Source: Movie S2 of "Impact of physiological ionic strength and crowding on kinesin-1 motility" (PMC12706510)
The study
The authors compare how a truncated kinesin-1 motor moves and diffuses in living cells and in reconstituted solutions, varying ionic strength and polymer crowding. The motor, K430, is rat kinesin-1 amino acids 1–430, lacking the cargo-binding tail.

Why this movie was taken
It is a control for the in-cell motility measurements. Recombinant K430 carrying SNAP tags labelled with Alexa Fluor 647 was delivered into live mouse embryonic fibroblasts (MEF) by fusion with liposomes. The cells also transiently express 2×FYVE-Venus, an early endosome marker (green). The caption calls the K430 signal magenta; in the frames the second colour looks red and is presumably K430. Single panel, confocal (Airyscan) imaging at 25 °C. Yellow arrowheads, added by the authors, point to selected K430 spots. The printed clock runs from 00:00 to 01:39, presumably min:s; the file has 19 frames, so about 5.5 s apart if evenly spaced. Scale bar 10 µm.

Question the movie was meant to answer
How do the K430 spots behave over time, and what is their spatial relation to the early endosomes?

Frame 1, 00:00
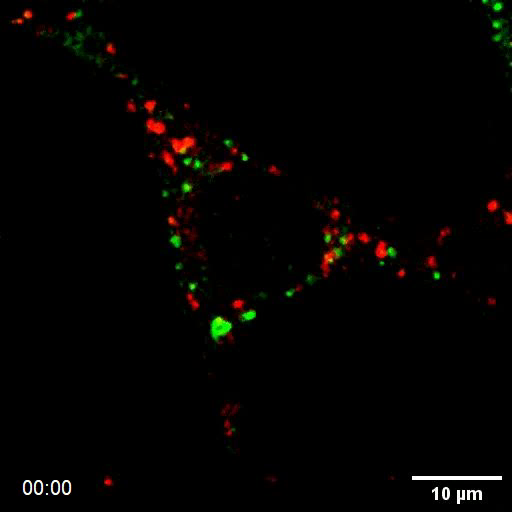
Mouse fibroblasts carry early endosomes whose membranes display the lipid PI3P, which 2×FYVE-Venus binds. Native motors normally haul such endosomes along microtubules. K430 keeps kinesin-1's motor domains and part of the stalk, so a dimer should walk toward microtubule plus ends, but without the tail it has no normal cargo attachment or tail autoinhibition. Liposome fusion is meant to put it straight into the cytosol. If cells swallowed the liposomes instead, K430 could sit inside endosomes and be carried by the cell's own motors, and this control tests for that.

At the start, K430 is in discrete spots and clumps around a dark region, probably the nucleus, and out along the cell's tapering processes. Early endosomes share these areas, including one swollen, possibly clustered, endosome beside the nucleus. Most K430 spots lack FYVE signal; a few touch or partly overlap endosomes, mainly in crowded cytoplasm flanking the nucleus, where proximity alone could explain it. Many spots are about 1 µm across, larger than the blur of a single dimer, so they probably hold many motors, as aggregates, unfused liposomes or material in FYVE-negative compartments such as lysosomes. A single frame cannot show whether any spot is walking, diffusing or stuck.

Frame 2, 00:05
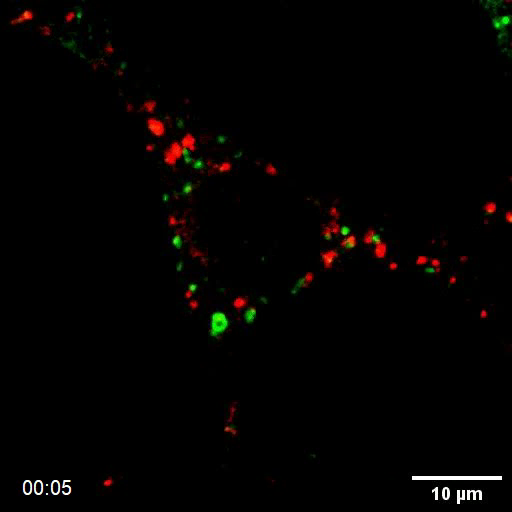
Over these 5 s the K430 population splits in behaviour. Most large spots beside the nucleus hold position, although a nearby clump rearranges, while several smaller ones along the right-hand process appear shifted by about 1-1.5 µm. If these are the same spots, their net speed is about 0.2-0.3 µm/s, well below the 1.1 µm/s measured in vitro for single rat kinesin-1 1–430 motors (PMC3411631) and the roughly 0.8 µm/s of tail-less kinesin-1 in living COS cells (PMC2749942). Intermittent walking, diffusion, native transport of a K430-filled compartment or cytoplasmic drift could each explain this, and one step cannot separate them.

Early endosomes also shift, and some contacts with K430 change: the overlap at the edge of the large clump is gone, suggesting chance proximity there, while one overlap right of the nucleus persists and could be real association. The swollen endosome now shows a clear FYVE-labelled rim around a dark lumen, favouring one enlarged vacuole over a cluster, with no detectable K430 in the lumen.

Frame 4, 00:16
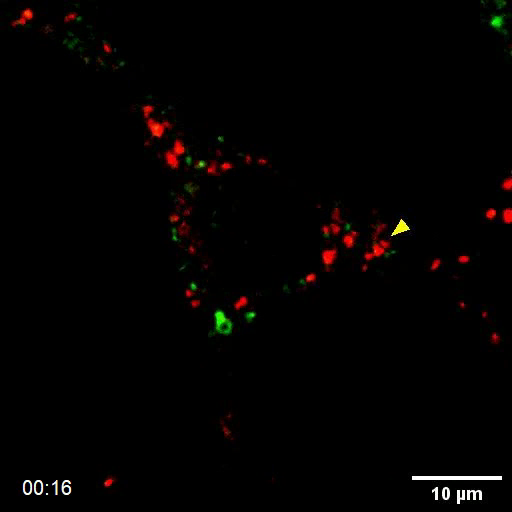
K430 spots keep moving without an attached FYVE signal. The authors now mark a spot at the base of the right-hand process; between 00:11 and 00:16 it appears to shift outward by about 1-1.5 µm, while a small early endosome sits about 1.2 µm from it. Farther along the process, spots scarcely advance by 00:11, then occupy positions about 2.5-3.5 µm farther out. If these are the same spots, that is roughly 0.4-0.7 µm/s, approaching the roughly 0.8 µm/s of tail-less kinesin-1 in living COS cells (PMC2749942), but they are too closely spaced to match with confidence. Bursts of motor-driven transport, probably plus-end-directed, would fit; native motors or local cytoplasmic flow remain possible.

The overlap right of the nucleus that I suggested might be a real association has largely disappeared, so it was probably transient contact or proximity. The swollen endosome now has a bright lobe beside its rim, perhaps a docked neighbour or membrane remodelling, and its lumen still contains no detectable K430.

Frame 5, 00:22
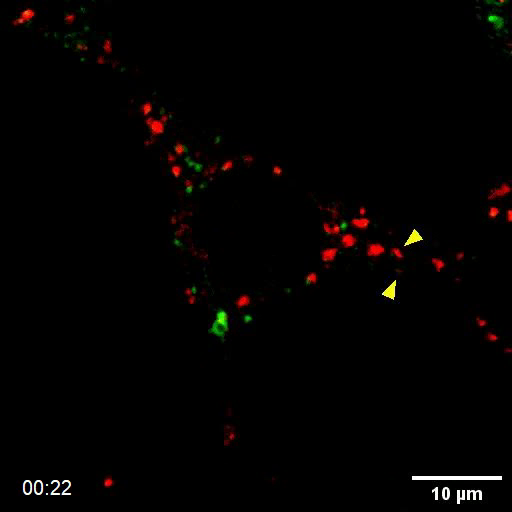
The marked K430 spot, if the same one, advances about 1.5 µm outward, near 0.3 µm/s, and separates from the clump at the process base. The next spots along the process barely shift, so uniform cytoplasmic flow is unlikely. Spot-by-spot transport along separate microtubules fits better, though confined diffusion or native motors could still contribute. The authors now mark a second, faint K430 spot beside it, with no clear earlier position.

Farther out, matching the three spots in order gives steps of about 2-3 µm (0.35-0.55 µm/s). Nearest-neighbour matching gives much shorter steps for two of them, so the speed remains uncertain.

The small endosome near the marked spot has faded or left focus, leaving at most a trace of FYVE there: continued K430 movement does not need a bright early endosome. Below the nucleus's right side, however, an endosome closes onto a nearly stationary K430 spot, a reminder that overlap can arise by approach. The swollen endosome keeps its lobe, and a faint K430 patch overlaps the point where lobe and rim meet; its lumen stays free of K430, so this could be a neighbouring spot rather than swallowed motor.

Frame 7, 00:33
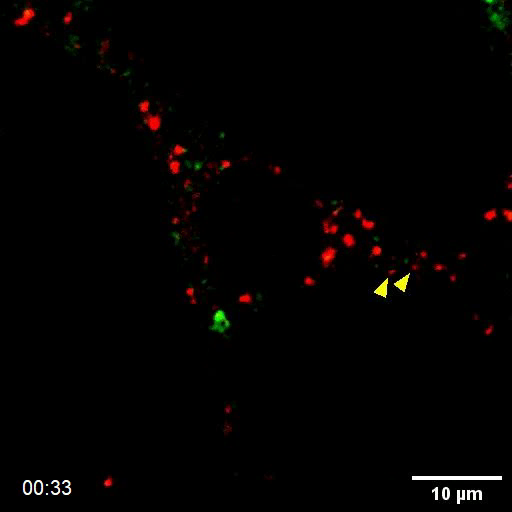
The two marked K430 spots now drift apart in opposite directions, which shared cytoplasmic flow cannot explain. The brighter one, if matched correctly, goes outward about 1.6 µm and then 0.9 µm, slowing from roughly 0.3 to 0.16 µm/s as it dims. The faint one creeps about 0.8 µm inward (0.07 µm/s). Walking K430 fits the outward one; the inward shift is small enough for diffusion, though dynein or an oppositely oriented microtubule could also produce it.

Farther out, nearest-neighbour matching puts two spots nearly 1 µm inward after 11 s, making my earlier picture of sustained outward bursts there less secure.

A small early endosome reappears beside the outward spot, then keeps pace with it: both advance about 0.8-0.9 µm while their centres stay about 1.0-1.1 µm apart. It may have been only dim or out of focus at 00:22, so that frame was weak evidence for endosome-independent movement. The pair could share a track or be linked, and one matched step cannot tell these from coincidence. The overlap below the nucleus's right side is gone, so it was transient.

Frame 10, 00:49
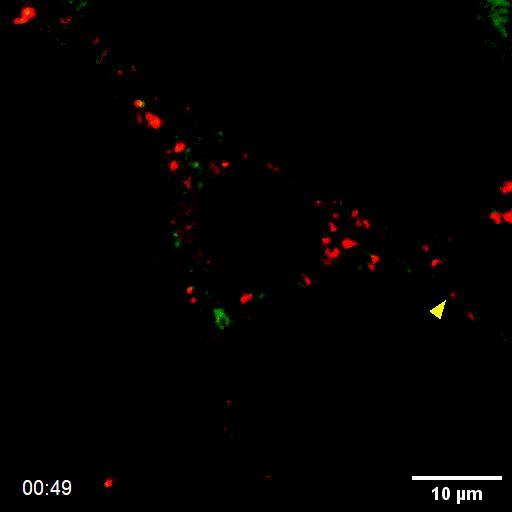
The marked K430 spot makes its clearest run yet: about 5.3 µm outward in 16 s, slowing from roughly 0.43 to 0.34 to 0.19 µm/s. It passes two spots that make less than 1 µm of net progress, which supports directed transport over bulk flow. Walking toward microtubule plus ends would fit, with slowing from pauses or crowding. The distance is several times the roughly 0.9 µm mean run of single tail-less kinesin-1 in living COS cells (PMC2749942), so several motors, or native motors on a compartment, are likelier than one dimer. The first step is ambiguous, because another spot lay equally close; the later steps are firmer.

The other marked spot moves inward about 1.8 µm in 5 s, then nearly stops and comes to lie against a larger spot at the process base. This faster step makes dynein or an oppositely oriented microtubule likelier than diffusion.

The small early endosome that had kept pace with the outward spot now stays within about 1 µm of its place, so the gap widens to about 5.5 µm. The run thus proceeds without FYVE-labelled cargo. In the upper-left process, an endosome that approached a K430 spot by 00:44 now overlaps it. The swollen endosome's rim has dimmed, but a dark lumen is still just visible, with no evident K430.

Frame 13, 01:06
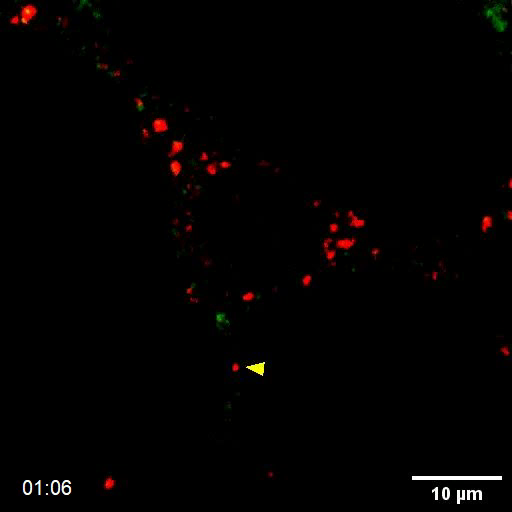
K430 spots alternate between transport and near-arrest, in neither case with an early endosome clearly attached. In the right-hand process the marked runner can no longer be followed with confidence. The simplest match is that it faded or left focus, while the spot just ahead of it went outward in three similar steps, about 5.4 µm in 17 s (0.33 µm/s). If the marked spot itself had taken over that position, its first step would need nearly 0.9 µm/s. Either way, K430-positive material moves toward the cell periphery, consistent with plus-end walking, though native kinesins could carry it.

Below the nucleus, a bright K430 spot appears by 00:55, by fast transport or from another focal plane. It then shifts under 1 µm and nearly stops, about 5 µm from the swollen endosome. A smaller K430 spot lies against or just below that endosome until 01:00, then disappears, suggesting passing contact.

One nearly stationary K430 spot in the upper-left process keeps FYVE signal beside or over it throughout, so a minority may be genuinely endosome-associated.

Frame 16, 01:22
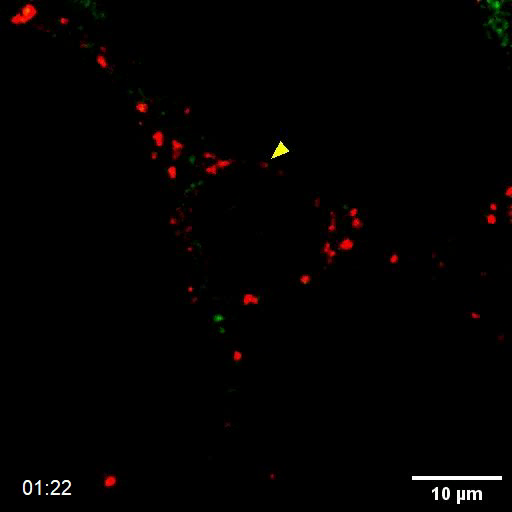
K430-positive material is still moving in short bursts, and not all of it outward. After its pause, the marked spot below the nucleus heads inward about 1.3 µm in 5.5 s (0.24 µm/s), slows to 0.4 µm, then slips back a similar distance. Dynein, or K430 on an oppositely oriented microtubule, could drive the inward step; the later wobble fits tethering or confined diffusion. The spot stays a few micrometres from the swollen endosome, whose FYVE signal is now two small patches, from fragmentation or a changed optical section.

In the right-hand process, a K430 spot near the base creeps outward about 2 µm in 16 s (0.13 µm/s) and brightens, with at most a trace of FYVE, slower than unloaded kinesin-1. Farther out, a bright K430 spot appears at 01:17, by fast transport or refocusing, and then barely moves. The newly marked spot, in the thin cytoplasm along the upper border of the nucleus, only jitters by under 1 µm, also without FYVE.

In the upper-left process, the K430 spot that abutted FYVE at 01:06 still carries weak FYVE signal over it, so this remains the best candidate for a genuine endosome association, although repeated chance contact is not excluded.

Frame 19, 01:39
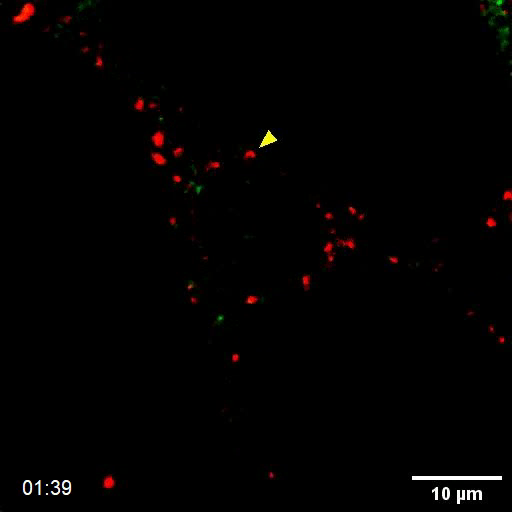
K430-positive material can advance through the thin cytoplasm along the upper border of the nucleus without an accompanying early endosome. The marked spot stops jittering and goes about 0.8 µm toward the clump at the nucleus's upper-left edge, nearly pauses, then covers another 1 µm (at most 0.18 µm/s), brightening without FYVE signal. Slow stop-and-go walking by K430 or native motors would fit, though three steps cannot exclude confined diffusion.

In the right-hand process, the slow creep does not continue: the spot near the base stays within about 0.4 µm of its place, as if tethered or stalled. A separate spot farther out moves out about 0.9 µm, returns about 1.7 µm, then dims or moves on. Two more spots appear beyond it, by fast transport or refocusing.

FYVE lies beside the K430 spot in the upper-left process again at 01:28 and is gone by 01:39, while another overlap forms at the nucleus's lower left. Overall, most K430 lies apart from FYVE-positive endosomes and moves without them. That argues against early-endosome carriage, but does not exclude FYVE-negative compartments or prove that K430 itself drives each movement.

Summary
K430 is a kinesin-1 fragment that should walk along microtubules without a cargo-binding tail, while FYVE marks PI3P-rich early endosomes. At 00:00 both occupied the cytoplasm around the nucleus and along the fibroblast's processes, mostly as separate spots. K430 then behaved as a mixed population. Large clumps beside the nucleus largely held position, while smaller spots moved in bursts. The clearest run, from 00:33 to 00:49, carried one spot about 5.3 µm outward, slowing from roughly 0.43 to 0.19 µm/s, as an endosome that had briefly kept pace with it stayed behind. A second marked spot moved inward over the same period. By 01:22 a spot below the nucleus had stepped inward, paused and wobbled, and by 01:39 another had advanced along the nucleus's upper border. An isolated K430 spot away from this cell wandered less than 0.5 µm throughout, so stage drift cannot explain these movements. Contacts with endosomes mostly formed and broke. Plus-end walking fits the outward runs, but native motors could also produce them.

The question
The movie answers partly. K430 spots pause, jitter and make short directed runs, mostly apart from early endosomes. In the first three frames, clear FYVE peaks lay within 0.5 µm of about 10% of K430 spots, against about 4% when the FYVE pattern was shifted, so overlap exceeds chance only slightly; dim FYVE under a brighter K430 spot would be missed. The best evidence is 00:33–00:49, when the gap between the running spot and a visible endosome widened to about 5.5 µm. Most contacts, as at 00:00 and 00:22, were later lost. The main exception is a slow spot in the upper-left process, with FYVE on or beside it from about 00:44 until after 01:28, so a small associated minority remains possible. Late frames are weaker evidence because FYVE dims in the main cell. Early-endosome carriage is therefore unlikely for most spots, but lysosomes or other FYVE-negative compartments are not excluded. Spot matching across 5.5 s intervals is uncertain, and nothing shows that K430 itself powers each run.

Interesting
1. K430 spots moved both inward and outward (00:22–00:49, 01:06–01:22), at 0.1–0.45 µm/s on the traceable runs. Single tail-less kinesin-1 averages about 0.8 µm/s over 0.9 µm in living COS cells (PMC2749942), and rat kinesin-1 1–430 about 1.1 µm/s in vitro (PMC3411631). Pauses hidden between frames, motor teams, mixed microtubule polarity or dynein on an enclosing compartment could explain the difference. I am fairly confident of the directions, not the cause. Faster imaging with labelled microtubule plus ends, dynein inhibition and a motility-dead K430 would separate these.

2. Many spots were about 1 µm across, whereas most K430 spots in the companion single-molecule movie are about 0.2 µm. The largest moved least: median step to the nearest spot in the next frame was about 0.1–0.3 µm for spots over 0.8 µm² and 1.2 µm for those under 0.4 µm², though flickering small spots inflate the latter. They could be aggregates, unfused liposomes or lysosomal contents. Lysosomal and liposome-lipid markers, plus single-molecule brightness measurements, would test this.

3. FYVE signal in the main cell fell by about 80%, and the swollen endosome went from a rim with a lobe (00:16) to a small patch (01:39). K430 signal also fell by about half, and the neighbouring cell's FYVE by about 40%, while the isolated K430 spot brightened roughly 2.5-fold. Bleaching combined with focus drift is therefore likeliest. PI3P loss or endosome maturation is speculative. Z-stacks, bleaching controls and Rab5/Rab7 co-imaging, with and without liposomes, would test it.

